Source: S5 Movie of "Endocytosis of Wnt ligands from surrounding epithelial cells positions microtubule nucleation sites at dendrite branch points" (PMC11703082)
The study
The authors use live imaging and genetics in the sensory neuron ddaE of Drosophila larvae to ask how signals from surrounding cells and endocytosis relate to microtubule nucleation in dendrites.

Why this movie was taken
It tests how tagged clathrin behaves when dynamin is disabled. GFP-Clc (clathrin light chain, driven in the neuron by 221-Gal4) is shown in inverted grey, so darker means more GFP-Clc. Left, control: heterozygous shi-ts1/+ larva. Right: male larva whose only copy of shibire (dynamin) is the temperature-sensitive shi-ts1 allele, which arrests endocytosis just before scission at high temperature. Both were kept at 37C for 15 min, then filmed with a heated objective collar. The view is the main trunk of the ddaE dendrite; the triangular junctions are branch points. Arrowheads are author marks on some GFP-Clc puncta. The printed clock runs from 0 to 59 s, about 1 s per frame. Scale bars 5 µm.

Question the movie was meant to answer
Does loss of dynamin function change the behaviour of GFP-Clc puncta in the dendrite, and if so, how?

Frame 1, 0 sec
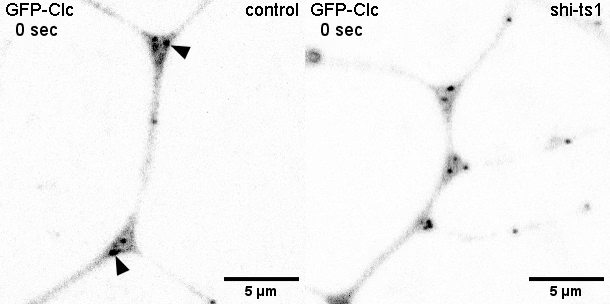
The ddaE neuron gathers clathrin at the branch points of its dendrite trunk, which suggests that these junctions are local sites of endocytosis or endosomal sorting. GFP-Clc reports clathrin light chain in two pools: soluble triskelia, seen as the haze filling trunk and junctions, and assembled coats, seen as dark puncta. In other cells, clathrin assembles on a patch of plasma membrane and bends it into a pit. Dynamin then constricts the neck until the vesicle pinches off, and the coat falls apart, returning triskelia for reuse, usually within a minute or so. Clathrin also coats endosomes and Golgi-derived membranes, so a punctum here need not be a single pit.

The shi-ts1 male has only heat-sensitive dynamin, and after 15 min at 37C any scission block should already be in place; the heterozygote keeps a normal copy. At this moment both neurons hold compact puncta in their branch points. The control also has a fainter one midway along the trunk, and the mutant has several in its thin side branches. Dynamin loss has therefore not prevented clathrin from assembling. One frame cannot reveal turnover: if puncta are stalled pits, they should persist and stay put in the mutant while control puncta move, appear or vanish.

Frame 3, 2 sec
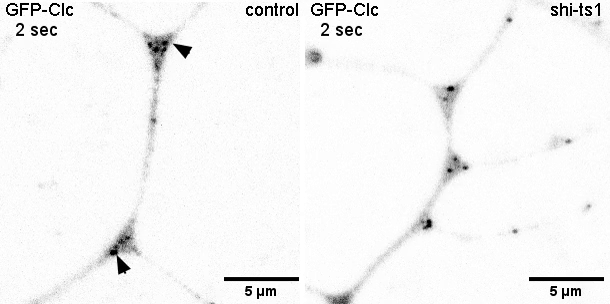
The control neuron already shows clathrin in two behaviours inside its branch points. The coat marked at the outer corner of the upper junction and the one marked at the edge of the lower junction both stay put, while the puncta around them take a new arrangement at each second, ending in the upper junction as a group of about four. Coat assembly and loss typically take tens of seconds in other cells, so changes this fast are more likely coated vesicles or endosomes jostling through the cytoplasm, or passing in and out of focus, than pits forming and finishing. The mid-trunk punctum also holds its place, so the dendrite as a whole is not sliding.

Without working dynamin, nearly all puncta keep their positions in junctions and side branches; one fainter punctum dims and the lowest cluster changes outline slightly. That fits coats still tethered to the plasma membrane by uncut necks, but the control's marked coats are just as still, and two seconds is too short to establish arrest.

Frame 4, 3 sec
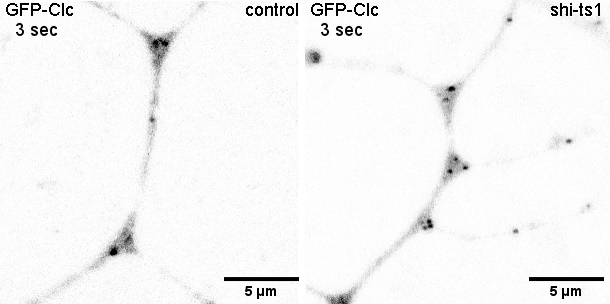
The control neuron's smaller clathrin structures keep redistributing around coats that hold still. In the upper junction the group of about four puncta becomes two dense clumps near its outer edge within one second, one of them the marked corner coat, which has not moved; in the lower junction the inner puncta blur into the haze while the one at the edge stays. The other upper clump could be coats drawing together or some leaving the focal plane; one second is too short to claim fusion or uncoating. The persistent corner, edge and mid-trunk puncta show that the control also has stable coats, perhaps maturing pits, longer-lived clathrin plaques or clathrin on an anchored endosome, so stillness alone does not identify a scission block.

In the dynamin-deficient neuron, puncta in the upper two junctions and side branches remain in place. The lowest cluster now resolves into three or four neighbouring puncta, so its earlier solid outline was probably several closely packed coats. They may be jiggling slightly on their membrane, but they do not disperse.

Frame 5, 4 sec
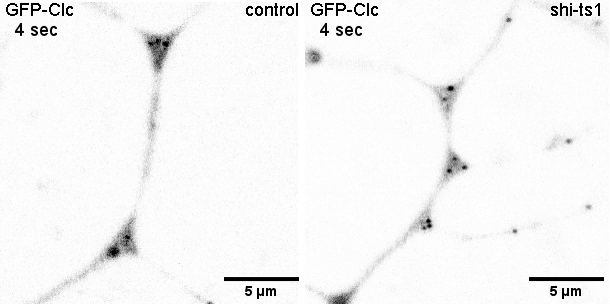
The control neuron's fixed coats are still present, while the clathrin at mid-trunk begins to change. The mid-trunk punctum loses about half its contrast and its peak now lies about 0.3 µm nearer the lower junction, so it is either starting to move or spreading into two weaker structures. Defocus contributes too, because the edge punctum in the lower junction turns broader and softer while an inner punctum there sharpens into a compact spot; uncoating could release triskelia in seconds in other cells, but would not do both at once. In the upper junction, the corner coat keeps its place and the neighbouring clump resolves into about two puncta, so those had probably not fused.

The dynamin-deficient neuron keeps its puncta in all three branch points and along the side branches, and the lowest cluster retains its closely packed spots. This continues to fit coats held on unsevered pits, though their persistence has been followed for only four seconds.

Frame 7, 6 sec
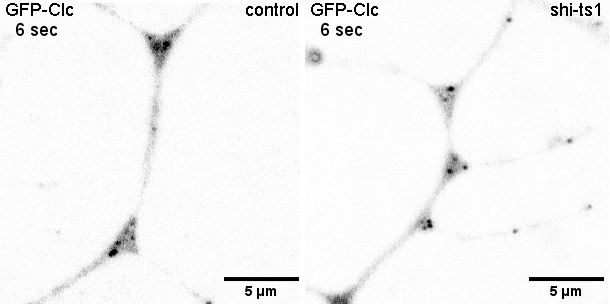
The control neuron's clathrin coats have mostly survived these two seconds rather than disassembled, and one structure has moved. At 5 s the whole dendrite softens, trunk included; at 6 s the corner coat of the upper junction and the edge coat of the lower junction are compact again in their old places, so that blur was a focus excursion and not uncoating. The mid-trunk punctum, however, comes back about 0.6 µm nearer the lower junction than at the start. The junctions on either side have not shifted, so it behaves like a carrier travelling along the trunk. Within the lower junction, the inner punctum seen at 4 s is faint, while a small one now lies beside the edge punctum. That may be a mobile clathrin-coated vesicle or endosome, or two structures at different depths.

The dynamin-deficient neuron keeps its main puncta in all three junctions and along the side branches, with only slight changes in intensity. This remains consistent with stalled pits, but the control's fixed coats also persist this long, so the difference to look for is in moving clathrin.

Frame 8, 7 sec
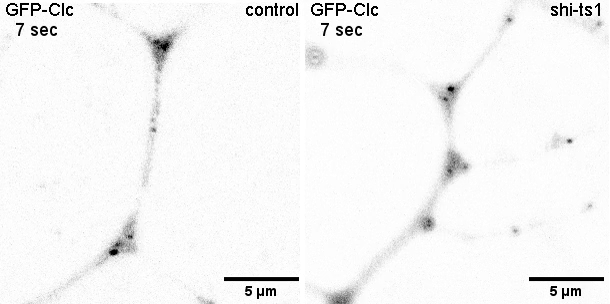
The control neuron's trunk clathrin has separated into a moving and a fixed part. The brighter spot stays about 0.6 µm toward the lower junction, and a fainter one is now distinct at the place where the mid-trunk punctum began. A carrier may have been sitting on a stationary coat and moved off, or a piece of clathrin-bearing membrane may have left a fixed site; the movie cannot tell these apart. In the lower junction the edge punctum persists, and an inner punctum is distinct again, so its faintness at 6 s need not have meant uncoating or departure.

In the dynamin-deficient neuron, the lowest cluster merges into one soft, rounded patch and the middle junction's puncta fade into haze, while the upper junction and one side branch keep sharp puncta. Synchronous coat loss is unlikely: this looks like a tilt or focal change, and the cluster should resolve again if its coats are still stalled there.

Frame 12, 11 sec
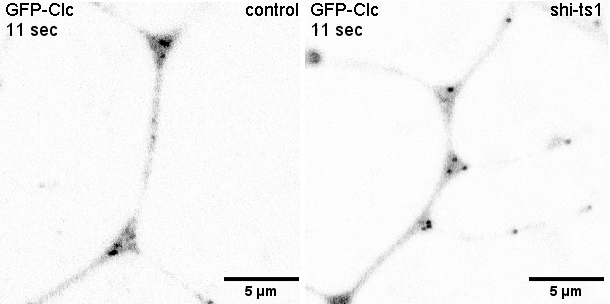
Without working dynamin, the neuron keeps its clathrin coats where they were, which passes the test set by the blur at 7 s. By 8 s the lowest junction's patch resolves again into three or four tightly packed puncta, and the middle junction shows about three; both groups hold their layout through 11 s, as do the side-branch puncta. Only a weaker spot in the upper junction fades. This fits coats on uncut pits, although a clathrin-bearing endosome could also sit still this long.

The control's clathrin includes a clear carrier. The trunk spot advances another half micron toward the lower junction by 11 s, about 1.1 µm from where it began, at roughly 0.1 µm/s on average, while the fainter coat stays at the starting place and both junctions stay put. Such slow net travel could be motor transport with many short pauses. Puncta in the upper junction rearrange every second, partly hiding the corner coat until it stands out again at 11 s, and inner ones in the lower junction come and go beside the persistent edge punctum. Some of that may still be depth changes.

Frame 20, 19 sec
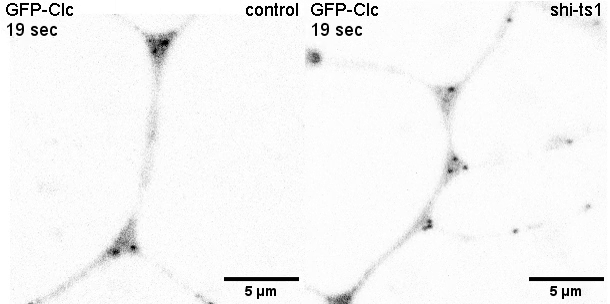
The dynamin-deficient neuron's clathrin coats have now stayed in place for eight more seconds: the trio in the middle junction, the tight group in the lowest junction, the main upper punctum and those in the side branches. Some dim or lose definition slightly, but none clearly travels or disappears. This fits coats held on uncut pits, although clathrin on anchored endosomes remains possible.

The control neuron's junction clathrin keeps changing arrangement. Distinct puncta in the upper junction, the corner coat among them, give way to haze at 15 s; a spot is back at that corner by 17 s and dense clumps by 18 s, too quickly for uncoating and fresh assembly to be the likely cause. In the lower junction the edge punctum persists, and a distinct one appears at the opposite corner by 19 s, perhaps a mobile carrier or a coat coming into focus.

The trunk carrier has paused: it keeps the position reached at 11 s until about 17 s, while the fainter fixed coat remains at the original site until 16 s. Carriers on microtubules commonly stop and restart, so the pause does not argue against transport. Both then blur as the whole trunk softens, which does not show coat loss.

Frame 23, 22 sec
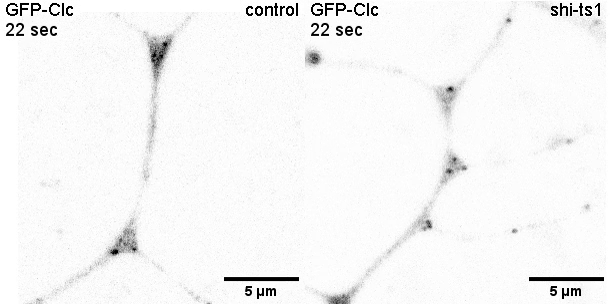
Clathrin coats in both neurons mostly persist over these three seconds. In the control, junction and trunk puncta all dissolve into haze together at 21 s, and compact puncta are back in both junctions a second later. Simultaneous uncoating and reassembly across a whole dendrite is not plausible, so this is a focus excursion. Across it, the upper junction's outer-corner coat and the lower junction's edge coat return in their old places, which marks them as fixed, and the lower junction's opposite-corner punctum is there too. The other upper puncta return in a new arrangement, from mobile carriers or a different depth. The trunk carrier is not visible at its paused position although the trunk is sharp again; it may have uncoated, moved on or lie at another depth, and the focal gap hides which.

The dynamin-deficient neuron keeps the main upper punctum, the middle trio, the tight lowest group and its side-branch puncta in place. Only a faint extra spot in the upper junction comes and goes, so the coats still behave as if held on uncut pits.

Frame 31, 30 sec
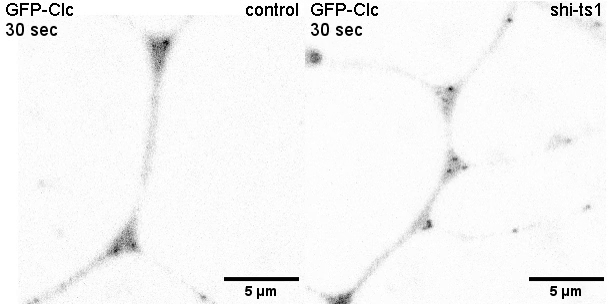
Half a minute in, the neuron without working dynamin still holds its clathrin coats where they began: the main upper punctum, the middle trio, the tight lowest group and the side-branch puncta. They dim slightly and the lowest group looks more merged, but none travels. Coats on pits that cannot be cut would persist like this, though anchored endosomes are not excluded.

The control neuron combines fixed and restless clathrin. The outer-corner coat of the upper junction and the edge coat of the lower junction hold their places, while other upper puncta shift around the first one, three in all at 26 s and two from 27 s. In the lower junction, the opposite-corner punctum is lost by 25 s while the edge coat stays sharp, so a whole-field focus shift cannot explain it; a carrier moving away, local tilt or uncoating could. The mid-trunk spots at 25 and 27 s lie at the original mid-trunk site, so that fixed coat outlasts the carrier that left it. In the thin side branch, the outer punctum shifts about half a micron toward the lower junction between 24 and 30 s, probably slow transport, unless the fine branch bends. The general haze at 30 s softens trunk and junctions together, so it is probably focal.

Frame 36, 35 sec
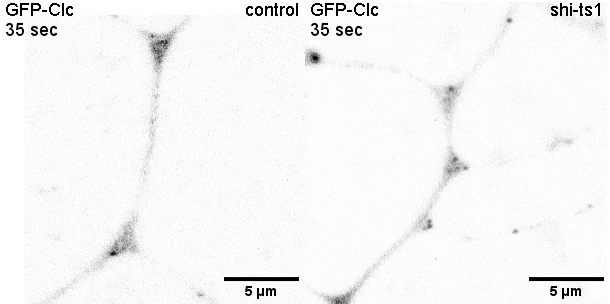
The control neuron keeps two coats fixed while other clathrin changes around them. After a whole-dendrite blur at 31 s, the lower junction again shows its edge punctum and, at 32 and 33 s, a punctum near the opposite corner that has faded by 35 s. The same structure may have moved or changed depth since 25 s, or a different carrier may be visiting that corner. In the upper junction, the corner coat is back at 32 s exactly where it was; from 33 s it dims but does not leave, and several smaller puncta appear spread through the junction, as mobile carriers or coats at different depths would.

The dynamin-deficient neuron keeps its middle trio and nearest side-branch puncta, and its lowest group resolves again into two or three spots. The main upper punctum softens from 32 s without moving away, while the large clathrin-rich body at the end of the side branch sharpens. These opposite changes suggest tilt, not uncoating, so the coats still fit stalled pits, with anchored endosomes possible.

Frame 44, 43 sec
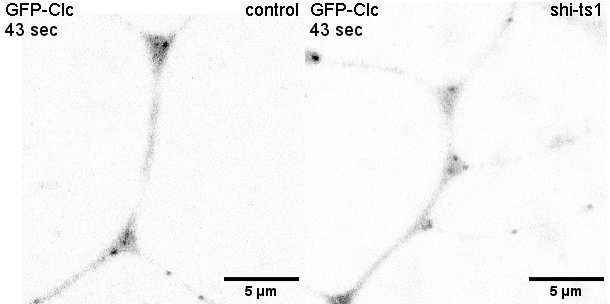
The control neuron now moves a clathrin carrier along the thin side branch of the lower junction. A faint spot beside the outer punctum at 40 s advances at every frame, covering roughly 2 µm toward the junction by 43 s and gaining contrast on the way, while the outer punctum stays put. About 0.65 µm/s suits motor transport of a clathrin-bearing vesicle or endosome along microtubules, and a pit fixed in the plasma membrane would not travel this way. Fly dendrite microtubules point their minus ends outward (PMC7067398), so this inward run would probably be driven by a plus-end motor.

In the upper junction, the outer-corner coat holds its place through 41 s, and after a brief blur at 42 s is sharp again at 43 s. Around it the other puncta change, from three in all at 39 s to two at opposite corners at 40 s. The lower edge coat also persists while inner ones change.

The dynamin-deficient neuron's coats dim and soften, especially at 42 s, yet the middle and lowest groups and side-branch puncta keep their places. Nothing there travels like the control spot, which fits a block in making new endocytic carriers, though one control carrier is little to compare with.

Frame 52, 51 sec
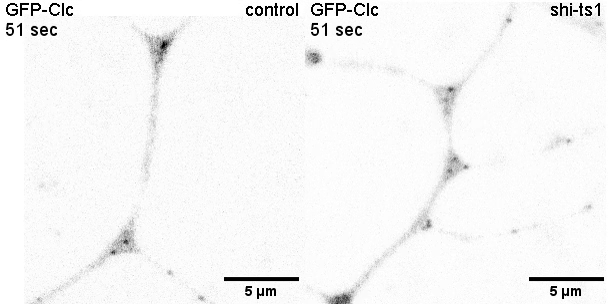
Clathrin coats in the dynamin-deficient neuron reappear where they were before. The main upper punctum sharpens at its old corner by 47 s, so its earlier softening was loss of focus, not uncoating. The middle trio is distinct again by 50 s, and the tight lowest group and nearby side-branch puncta also keep their places. Meanwhile the body at the end of the side branch changes from a compact spot to a broader, ring-like outline, which fits the same tilt. Position-holding for 51 s fits stalled pits, though anchored endosomes remain possible.

The control's clathrin still redistributes in the upper junction around its corner coat: a second punctum sits at the opposite corner at 47 s, then the fixed corner carries a larger, denser clump at 50 and 51 s, probably coats gathering there or coming into focus. In the lower junction, the edge punctum fades and returns, with an inner one distinct at 51 s. The side-branch carrier has paused after its run: it slips outward by about half a micron from 46 to 48 s, creeps partly back by 51 s, and makes no net progress. Stops and short reversals like these are usual for cargo pulled by several motors in other cells.

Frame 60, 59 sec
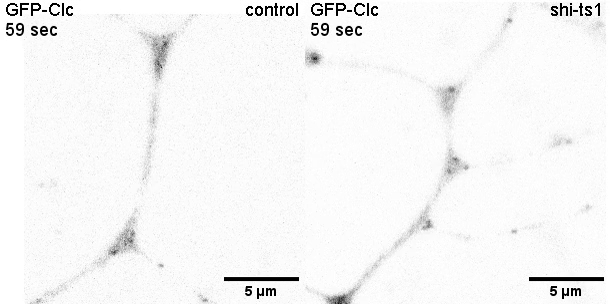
The control neuron's clathrin carrier steps again toward the branch point. The inner side-branch spot holds until 55 s, moves about 0.6 µm toward the lower junction by 57 s, then stays there to 59 s. The outer punctum does not follow, and the junction's edge coat stays put, so the dendrite is not sliding: a vesicle or endosome is pausing and stepping, probably on microtubules. At the upper junction's outer corner the dense clump stays compact to 54 s and shrinks by 56 s to a faint spot in the same place, while clathrin signal gathers at the trunk end by 58 s. Redistribution, partial uncoating or depth change could each explain that.

The dynamin-deficient neuron ends with its main upper punctum, middle trio, lowest group and side-branch puncta within about 0.1 µm of where they started. Both neurons therefore hold fixed coats for the minute; what dynamin loss removes is the shifting and travelling clathrin seen only in the control. A block in cutting pits would do this by stopping the supply of new carriers, but clathrin on anchored endosomes, and focal shuffling in the control, remain caveats.

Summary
The ddaE neuron concentrates clathrin at its dendrite branch points, as soluble light chain (haze) and assembled coats (puncta). In other cells, coats shape membrane into pits, dynamin cuts the necks, and the coats then disassemble.

The control holds both fixed and mobile clathrin. The coats marked at the upper junction's outer corner and the lower junction's edge recur in place all minute, and a weaker fixed coat sits mid-trunk. Other junction puncta rearrange almost every second. A trunk carrier moved about 1.1 µm between 3 and 11 s, leaving the mid-trunk coat behind, then paused. A side-branch carrier ran about 2 µm in three seconds (40–43 s), paused, and stepped 0.6 µm at 55–57 s, both toward the lower junction. Whole-dendrite blurs at 21 and 31 s were focal.

With dynamin disabled, the main upper punctum, middle trio, lowest group and side-branch puncta kept their positions to within about 0.1 µm from 0 to 59 s. They faded and at times blurred, but resolved again in place. No travelling punctum was seen.

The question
Yes, for these two neurons. Losing dynamin leaves fixed GFP-Clc puncta in place and removes most mobile ones. From one second to the next, roughly 70–98% of detected mutant junction puncta reappear at the same spot. In the control, outside its two marked coats, fewer than about one in five do. A block in scission explains this if mobile puncta are carriers that scission supplies. Immobility alone does not show stalled pits, because control coats are also fixed.

The movie does not show scission or membrane position. Focal changes exaggerate control shuffling, some detected control puncta are probably noise in the haze, and there is one neuron per genotype, so neither lifetimes nor a general effect can be measured.

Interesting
1. The control's fixed coats outlast a typical pit, about a minute in other cells, and resemble longer-lived plaques (PMC2731173). In the study's companion movie, AP-2 sits on fixed clathrin puncta, which favours plasma membrane. An anchored endosome is possible; Golgi is less likely, being seen only occasionally at proximal ddaE branch points (PMC7067398). Persistence is fairly certain, identity is not. Co-image AP-2 and Rab5 at 37C in both genotypes.

2. Mutant coats fade to about 0.4–0.7 of their starting contrast, while trunk haze keeps about 0.9. Control fixed coats keep about 0.7–1.0 while trunk haze falls to about 0.6. Stalled coats may therefore exchange little clathrin with the soluble pool, and in the companion bleaching movie a mutant punctum recovers more slowly. Focus drift and saturated early frames keep confidence moderate. Repeat the bleaching after 15 min of heating, in several neurons.

3. A clathrin-rich body lies at the far end of one mutant side branch. Its changes between broad, compact and ring-like follow focus, being ring-like in the 7 s blur too, so its shape is unknown. It could be an enlarged endosome, a swelling or a structure in another cell. Its existence is certain, its link to dynamin loss is not, since no comparable body is visible in the control field. Use a membrane marker and z-stacks in several neurons of both genotypes, before and after heating.

